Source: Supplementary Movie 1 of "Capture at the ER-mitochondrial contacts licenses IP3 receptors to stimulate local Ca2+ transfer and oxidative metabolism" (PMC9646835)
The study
The authors use HEK293 cells lacking all three IP3 receptor isoforms (TKO), put back tagged receptors, and study where these ER calcium channels sit and move relative to mitochondria, and how this relates to calcium signalling and metabolism.

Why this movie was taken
It tests a drug-inducible linker. The cell expresses IP3R3 fused to mRFP and FRB, and an outer mitochondrial membrane (OMM) anchor fused to FKBP and YFP. Rapamycin makes FRB and FKBP bind each other. A CFP targeted to the ER lumen shows ER shape. Live confocal imaging, four panels: top left, mRFP-IP3R3 (magenta); top right, OMM-YFP (green); bottom left, ER-CFP (cyan); bottom right, mRFP-YFP overlay, with IP3R3-OMM co-localization in white. 13 frames; the printed clock runs from 0 to 12 min, so about 1 min per frame. A "+Rapamycin" label marks treatment; the exact time of addition is not stated in the text. No scale bar is given.

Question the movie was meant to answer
Does the distribution of IP3R3 relative to the OMM, or the shape of the ER, differ before and after rapamycin, and if so how and when?

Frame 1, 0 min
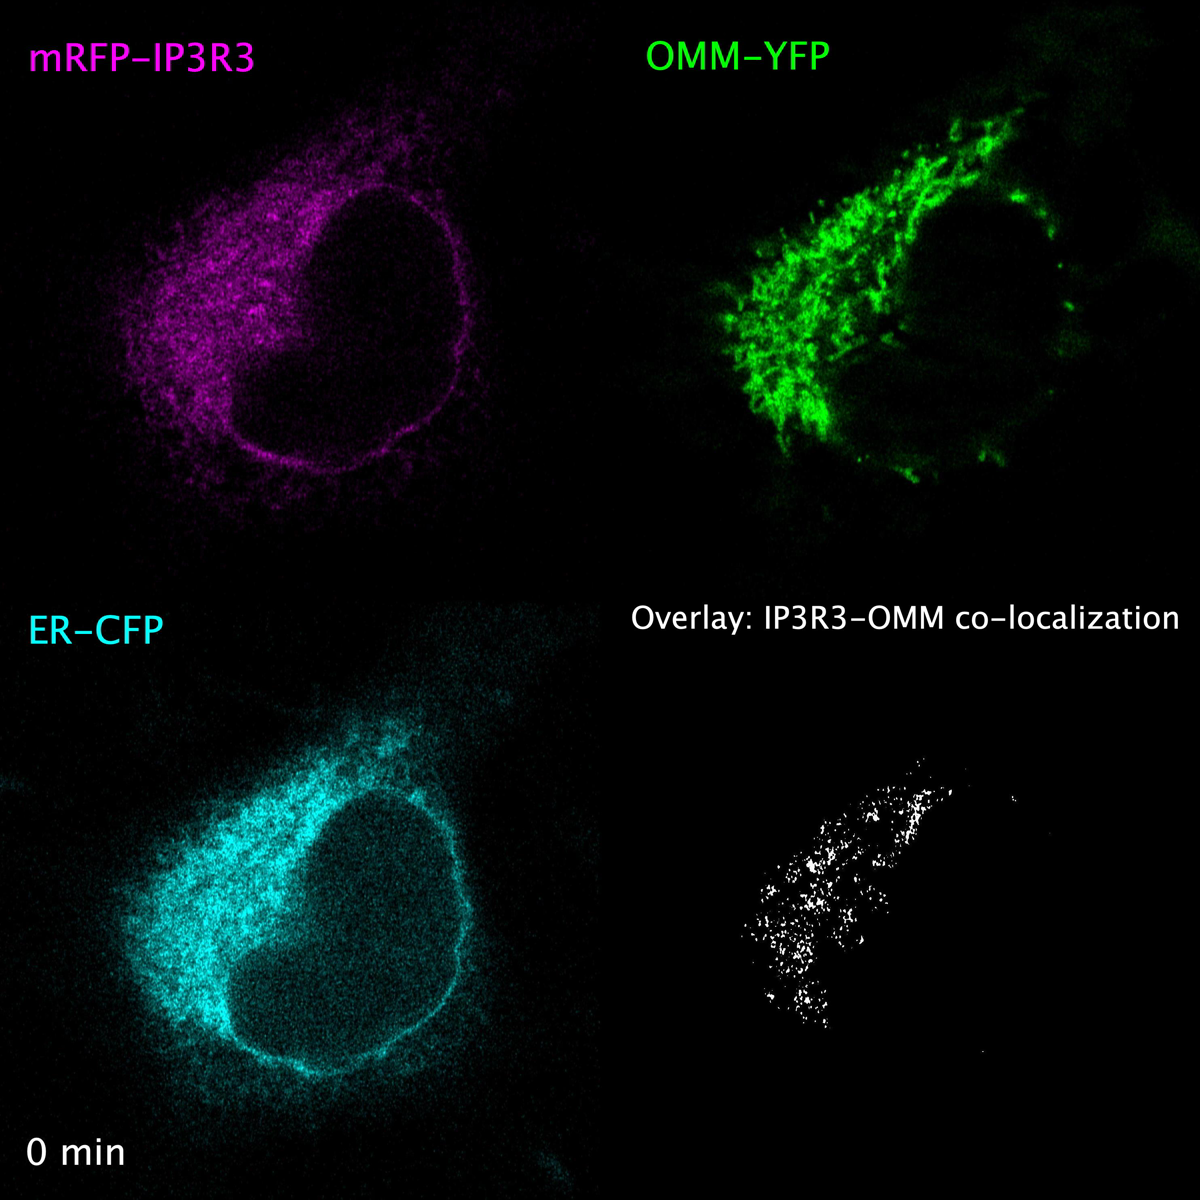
IP3 receptors are tetrameric channels in the ER membrane that release stored calcium when IP3 binds. Where ER lies close to mitochondria, that release can raise calcium locally enough for mitochondrial uptake, which helps tune oxidative metabolism. This HEK293 cell lacks its own receptors, so the signal reports only the reintroduced IP3R3. The linker asks whether these channels can move within the continuous ER membrane and be held at mitochondria: rapamycin should lock FRB on IP3R3 to FKBP on any OMM within reach, trapping channels as they diffuse past.

No rapamycin label is present yet, so this is the baseline. IP3R3 is spread through the ER, following the ER-CFP pattern across the dense cytoplasm beside the indented nucleus and around the nuclear envelope, which is continuous with the ER. Mitochondria form a crowded network of short tubules on that same side, with only a few along the far side of the nucleus. Co-localization is limited to scattered specks among the crowded mitochondria. Some may be real ER-mitochondria contacts, but in such packed cytoplasm, confocal resolution would also give chance overlap. The IP3R3 along the mitochondria-poor nuclear envelope is a useful reference: if trapping draws on a mobile pool, it could dim there while the ER-CFP rim persists.

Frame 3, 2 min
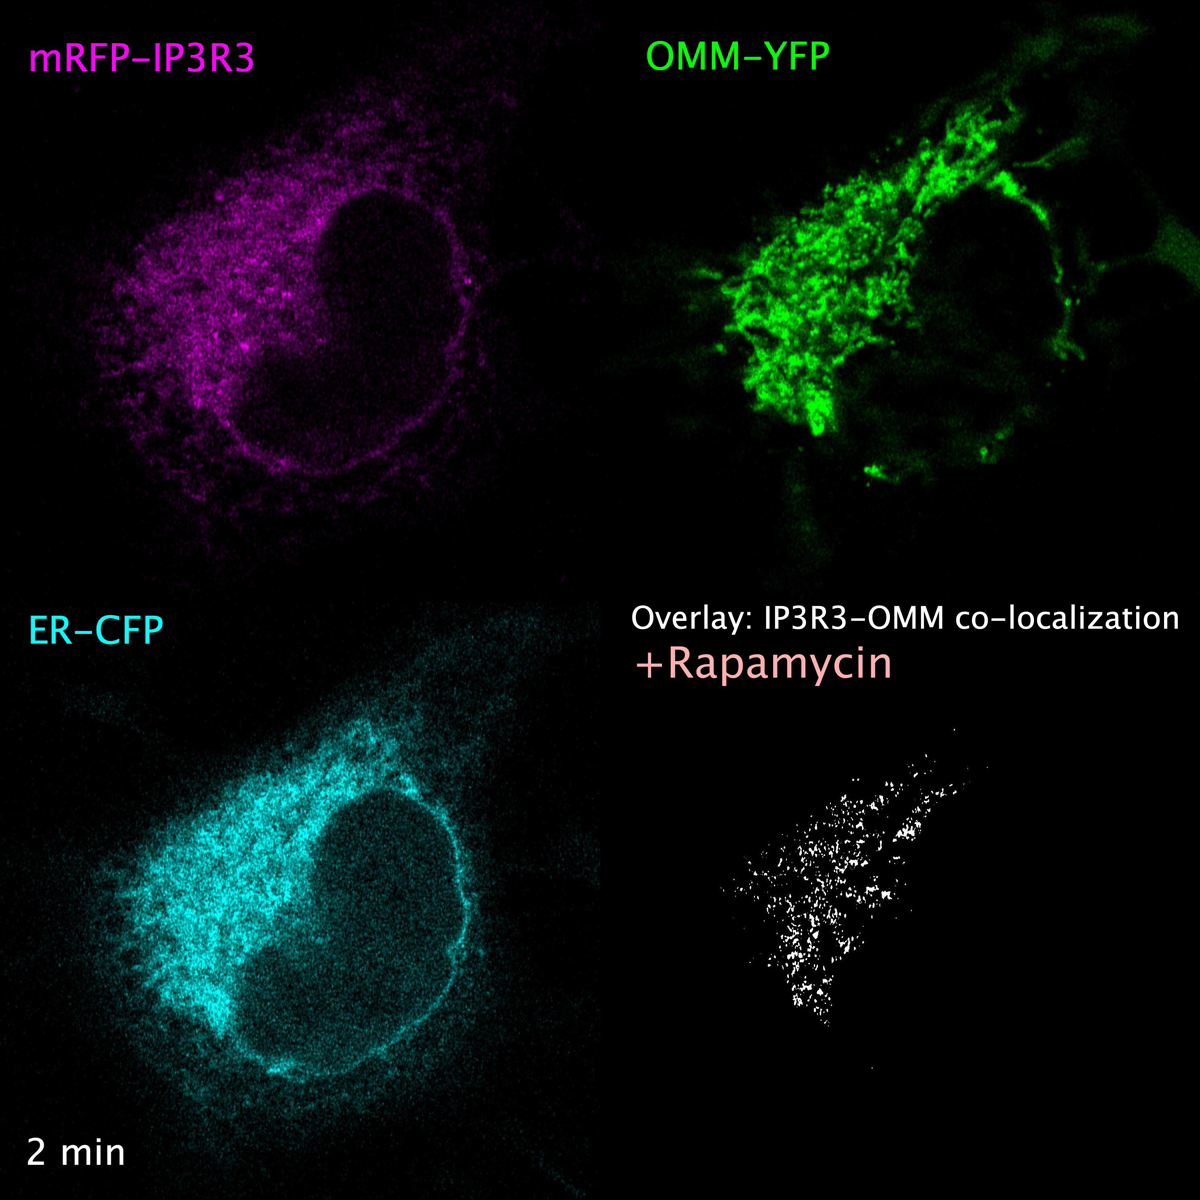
Rapamycin is now marked as present, but IP3R3 has not yet clearly gathered on mitochondria. The receptor still spreads through the ER, with a few brighter puncta in the perinuclear cytoplasm. Its overlap with the OMM remains scattered specks, shifted along with the mitochondria but not clearly denser than at baseline. The drug probably still has to enter the cell and bridge FRB to FKBP, and only receptors already beside an OMM could be caught at once; the rest would have to diffuse there through the ER membrane.

The IP3R3 nuclear rim looks fainter, but this is not yet evidence of depletion: the ER-CFP rim persists but also changes in places, and the fuller mitochondrial network and newly visible neighbouring processes suggest a slight focus shift. Mitochondria were already extending along the far side of the nucleus at 1 min, before the label, so that rearrangement need not come from the linker. The ER keeps its overall form.

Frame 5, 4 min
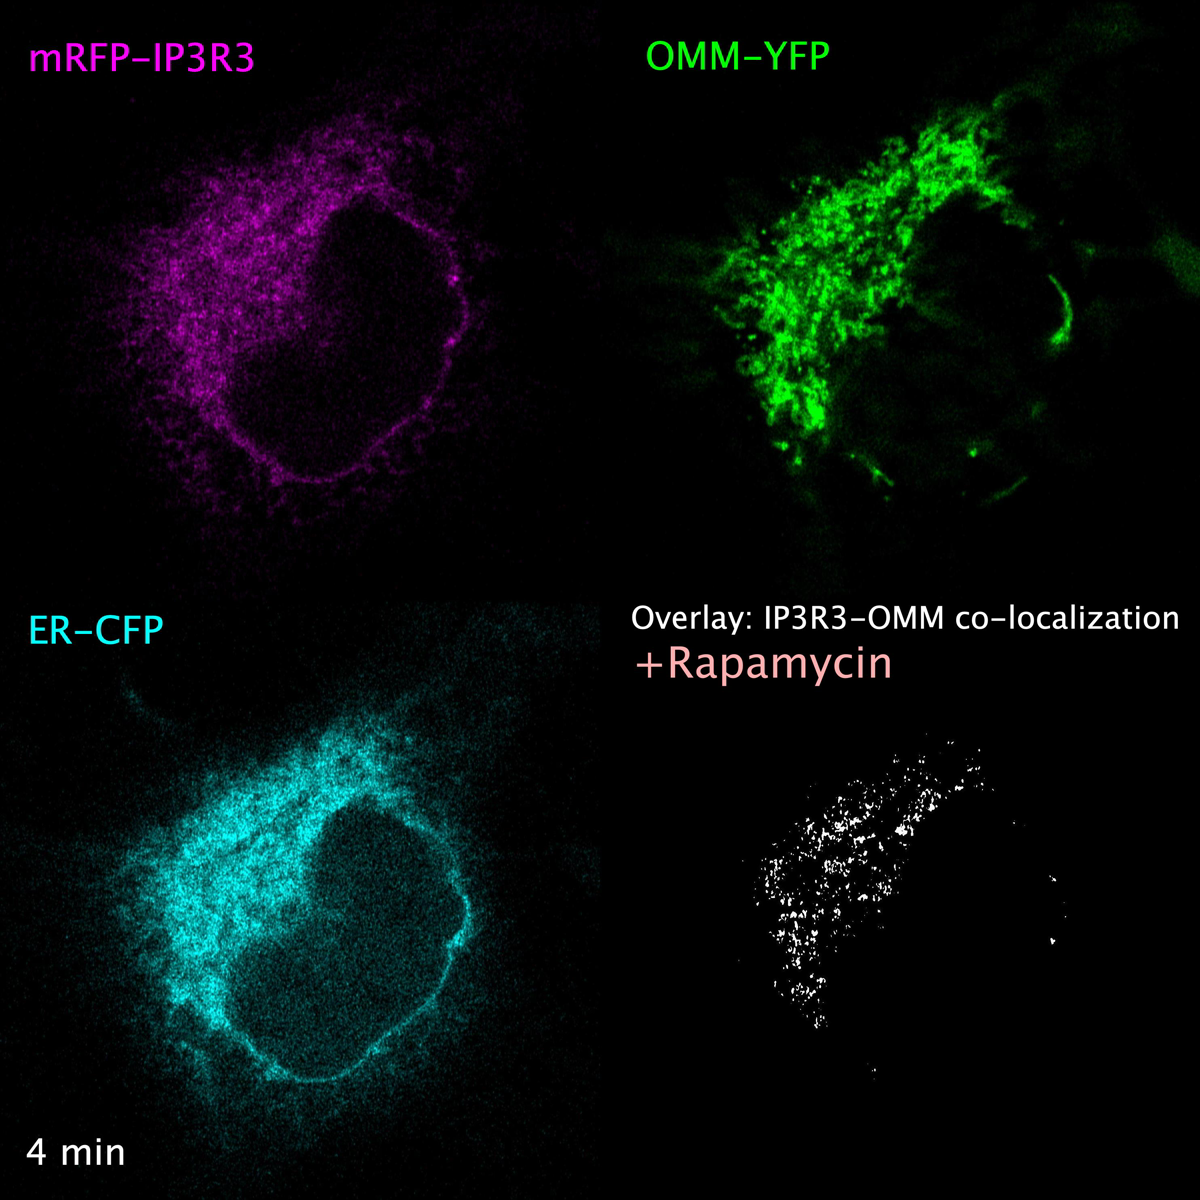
IP3R3 is still distributed like the ER as a whole, about two minutes after rapamycin was first marked, so any capture at mitochondria is at most at the limit of what this view can resolve. Among the crowded mitochondria the receptor is about as bright over mitochondria-rich spots as in the ER gaps between them, 1.05 to 1 at 4 min against parity at baseline. The receptor's nuclear rim is again continuous and distinct, and the ER-CFP rim has recovered with it, so the fainter rim at 2 min was probably a focus effect and not depletion.

On the far side of the nucleus, where a few overlap specks were already present before the drug, specks now appear further along the envelope at 3 and 4 min. One lies where an IP3R3 spot on the rim meets the end of a curved mitochondrion. This could be an early tether, but ER-CFP is also brighter there, so extra ER membrane or chance overlap would explain it equally well.

Mitochondria look longer and more spread at 3 min, then shorter and more clumped at 4 min, probably from their own motility plus a changing optical plane. The ER keeps its form. Drug entry, linker assembly and receptor diffusion could each still be limiting.

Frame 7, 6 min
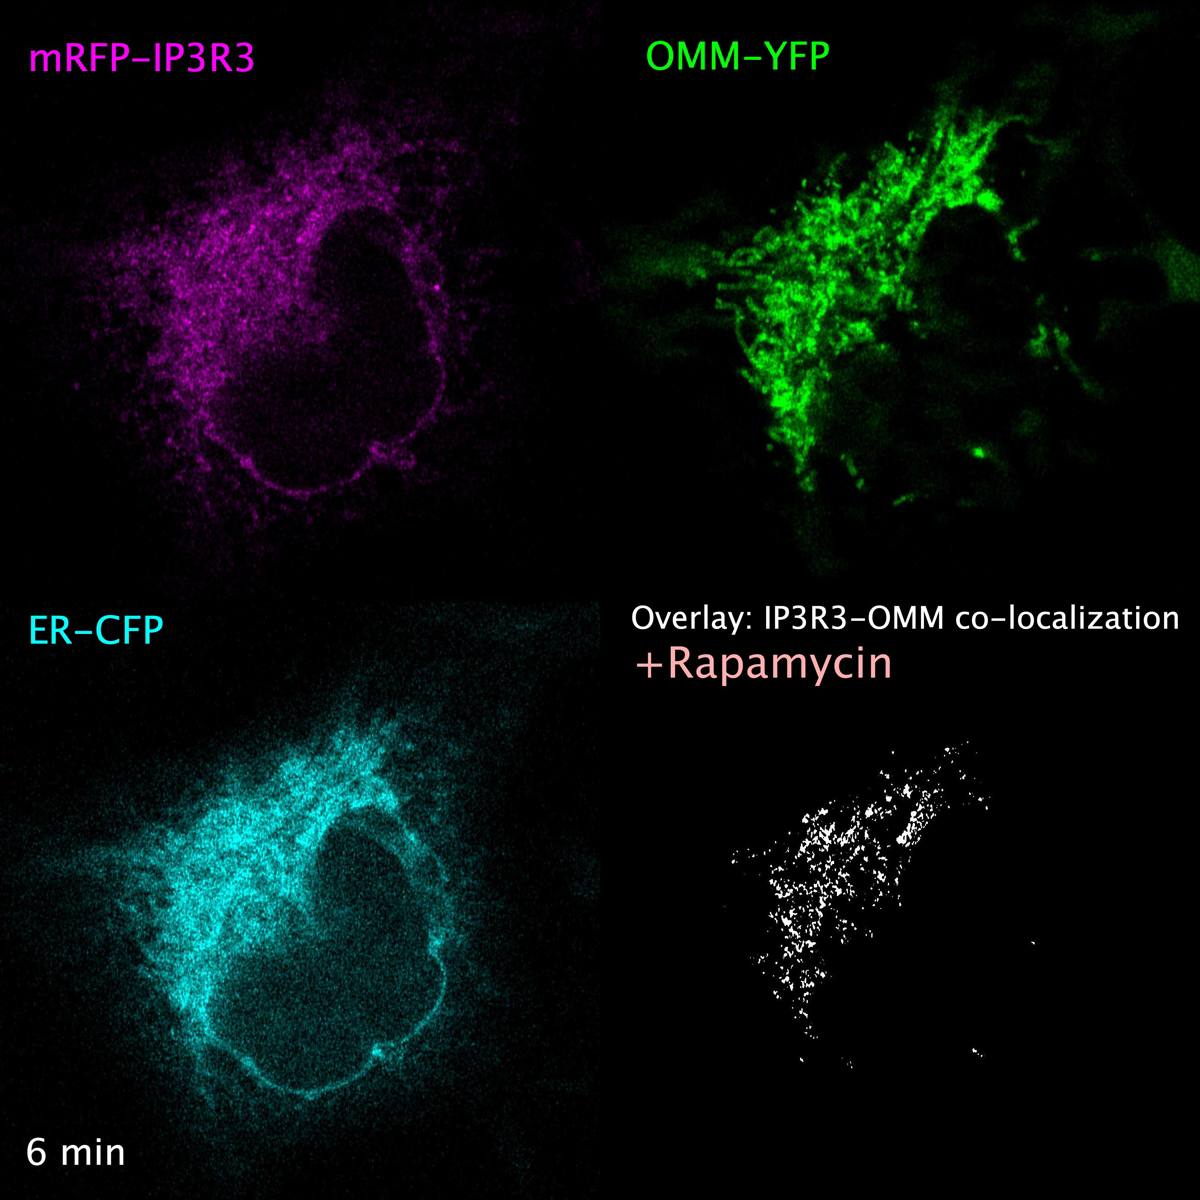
The linker is now probably capturing IP3R3, three to four minutes after rapamycin was first marked. Among the crowded perinuclear mitochondria the receptor becomes brighter over mitochondria-rich spots than in the ER between them, by about 1.1 times at 5 min and 1.2 times at 6 min, where at baseline the two were equal. ER-CFP shows no such shift, and overlap area grows by more than a third from 4 to 6 min while mitochondrial area hardly changes, so chance overlap from rearranging mitochondria is a weaker explanation. This is what would happen if the first channels were held where ER already lies against the OMM. Most IP3R3 still follows the ER as a whole.

Capture is not evident along the mitochondria-poor envelope. On the far side of the nucleus the curved mitochondrion breaks up or leaves the plane and its overlap shrinks to a few specks, which weakens the idea of a stable early tether there. At the lower rim, overlap appears where the envelope begins to indent at 5 min, beside a mitochondrion that was there before the drug. IP3R3 and ER-CFP brighten together at this notch, so it shows gathered membrane more than receptor enrichment.

The nuclear outline has become more lobed in both ER markers, from nuclear deformation or a shifted plane. At 6 min both rims dim together, so there is no clear depletion, and the ER keeps its overall form.

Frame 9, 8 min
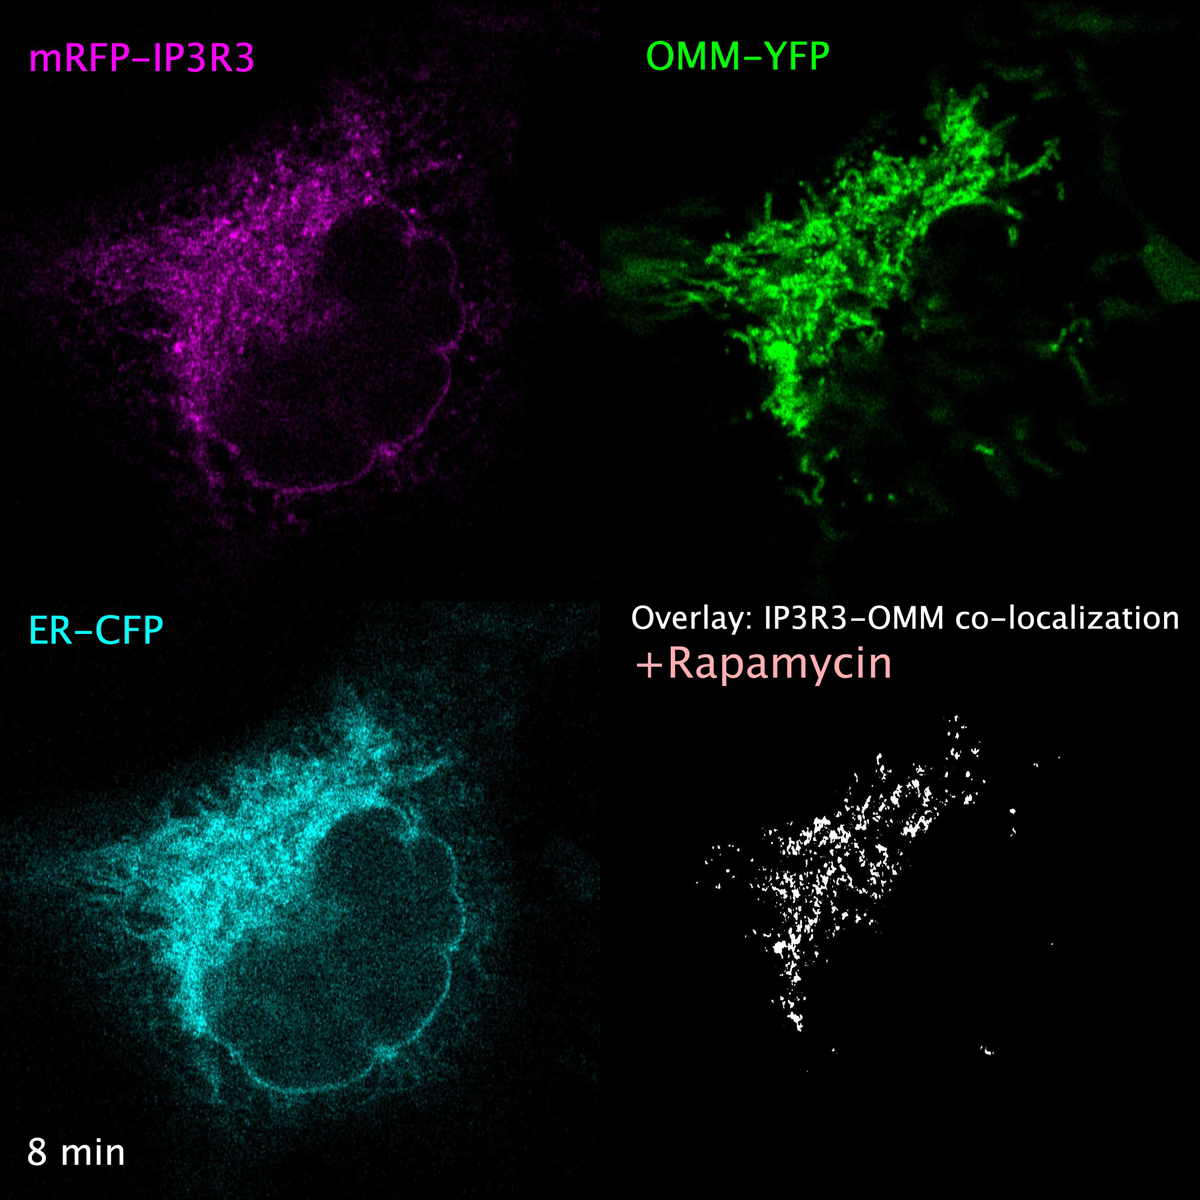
IP3R3 is now clearly accumulating at mitochondria, though most of it still follows the ER broadly. In the perinuclear cytoplasm the receptor is more punctate and about 1.4 times as bright over mitochondria-rich spots as in the ER between them. Overlap area has nearly doubled since 4 min, and small specks give way to coarser patches. ER-CFP strands also look somewhat coarser, from ER movement or a changed focal plane, but ER-CFP's own contrast between those two regions barely changes, so ER rearrangement cannot explain much of the receptor's shift. The ER between mitochondria holds slightly less IP3R3 relative to ER-CFP than at 4 min, which fits nearby ER supplying the trapped channels. Individual patches still change size and shape between 7 and 8 min, so single sites need not be stable anchors.

The small overlap by the lower nuclear notch lasts from 6 to 8 min, which makes momentary chance overlap less likely there. IP3R3 at the notch rises relative to ER-CFP at 7 min, but it does so along much of the envelope too, so local enrichment remains unproven.

The nuclear envelope becomes more scalloped in both ER markers. IP3R3 still lines it, so any capture has not visibly drained this pool, and the ER remains a continuous network without collapsing onto mitochondria.

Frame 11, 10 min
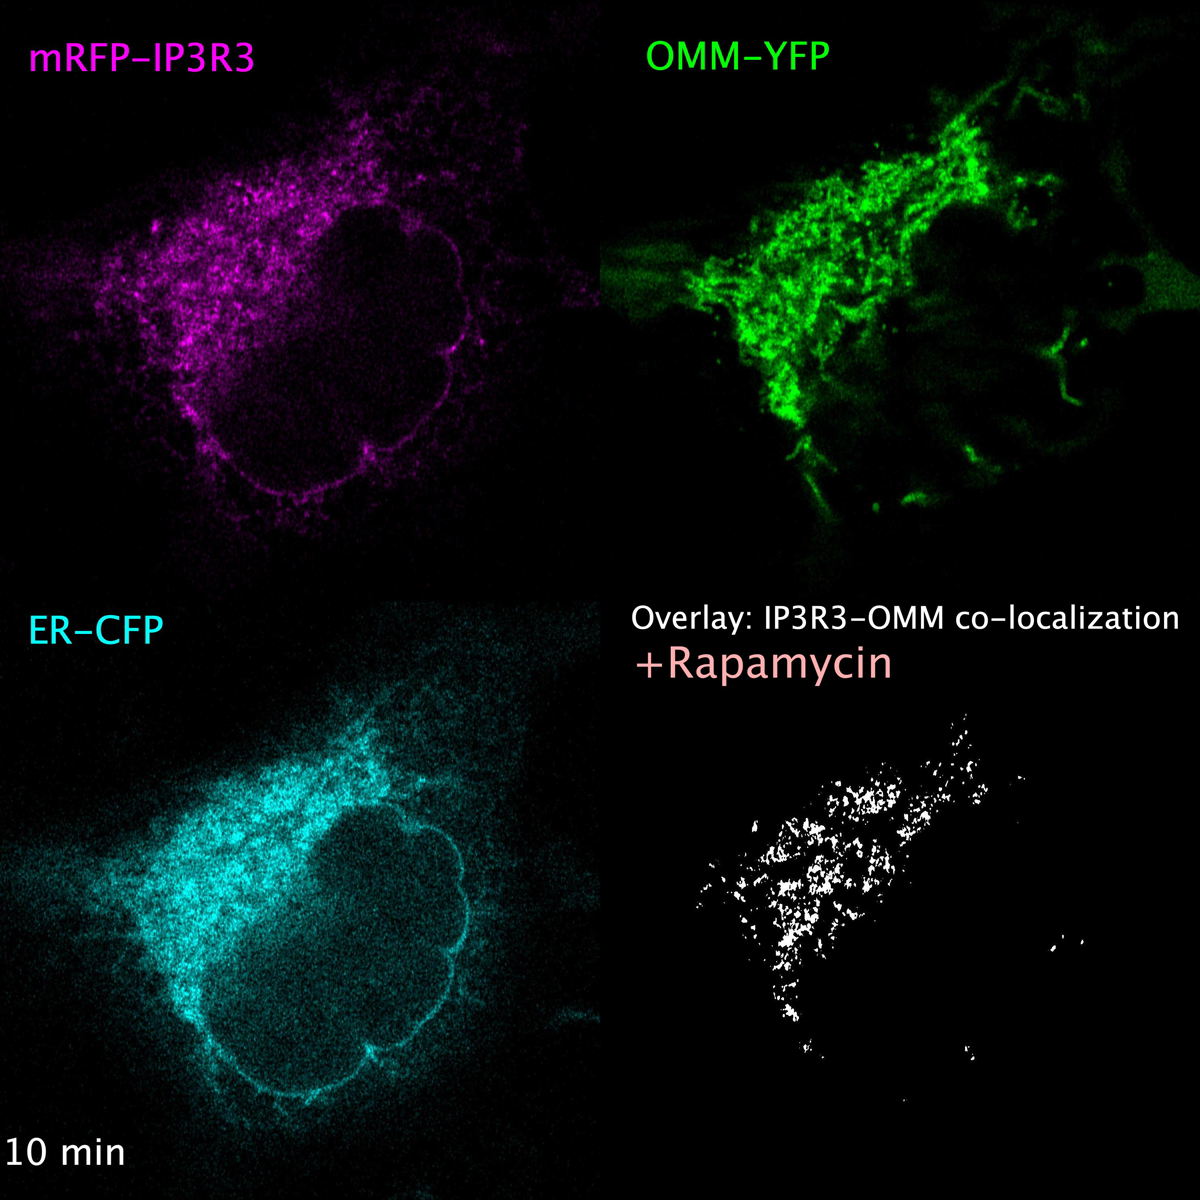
IP3R3 continues to be held at mitochondria, and its fine pattern now differs plainly from that of the ER lumen. In the perinuclear cytoplasm IP3R3 gathers into more bright puncta by 9 and 10 min, while ER-CFP becomes smoother there, so coarser ER strands are not the source of the receptor's graininess. Overlap with the OMM steps up at 9 min and holds at 10 min, more than twice its area at 4 min, in line with diffusing channels being caught over minutes. Mitochondria also pack closer together, with fewer extensions at the cell's edge, so crowding may add some overlap. The receptor remains about 1.4 times as bright over mitochondria-rich spots as between them, close to its 8 min value, so accumulation may have slowed for a moment or been masked by the rearrangement.

The small overlap at the lower nuclear notch persists and shifts with the notch and its mitochondrion, as a tether would, but IP3R3 is not gaining on ER-CFP there and falls a little at 10 min. Specks also appear by the branched mitochondrion beyond the nucleus, but may be transient.

IP3R3 still lines the nuclear envelope, so capture is partial, and the ER keeps its overall form.

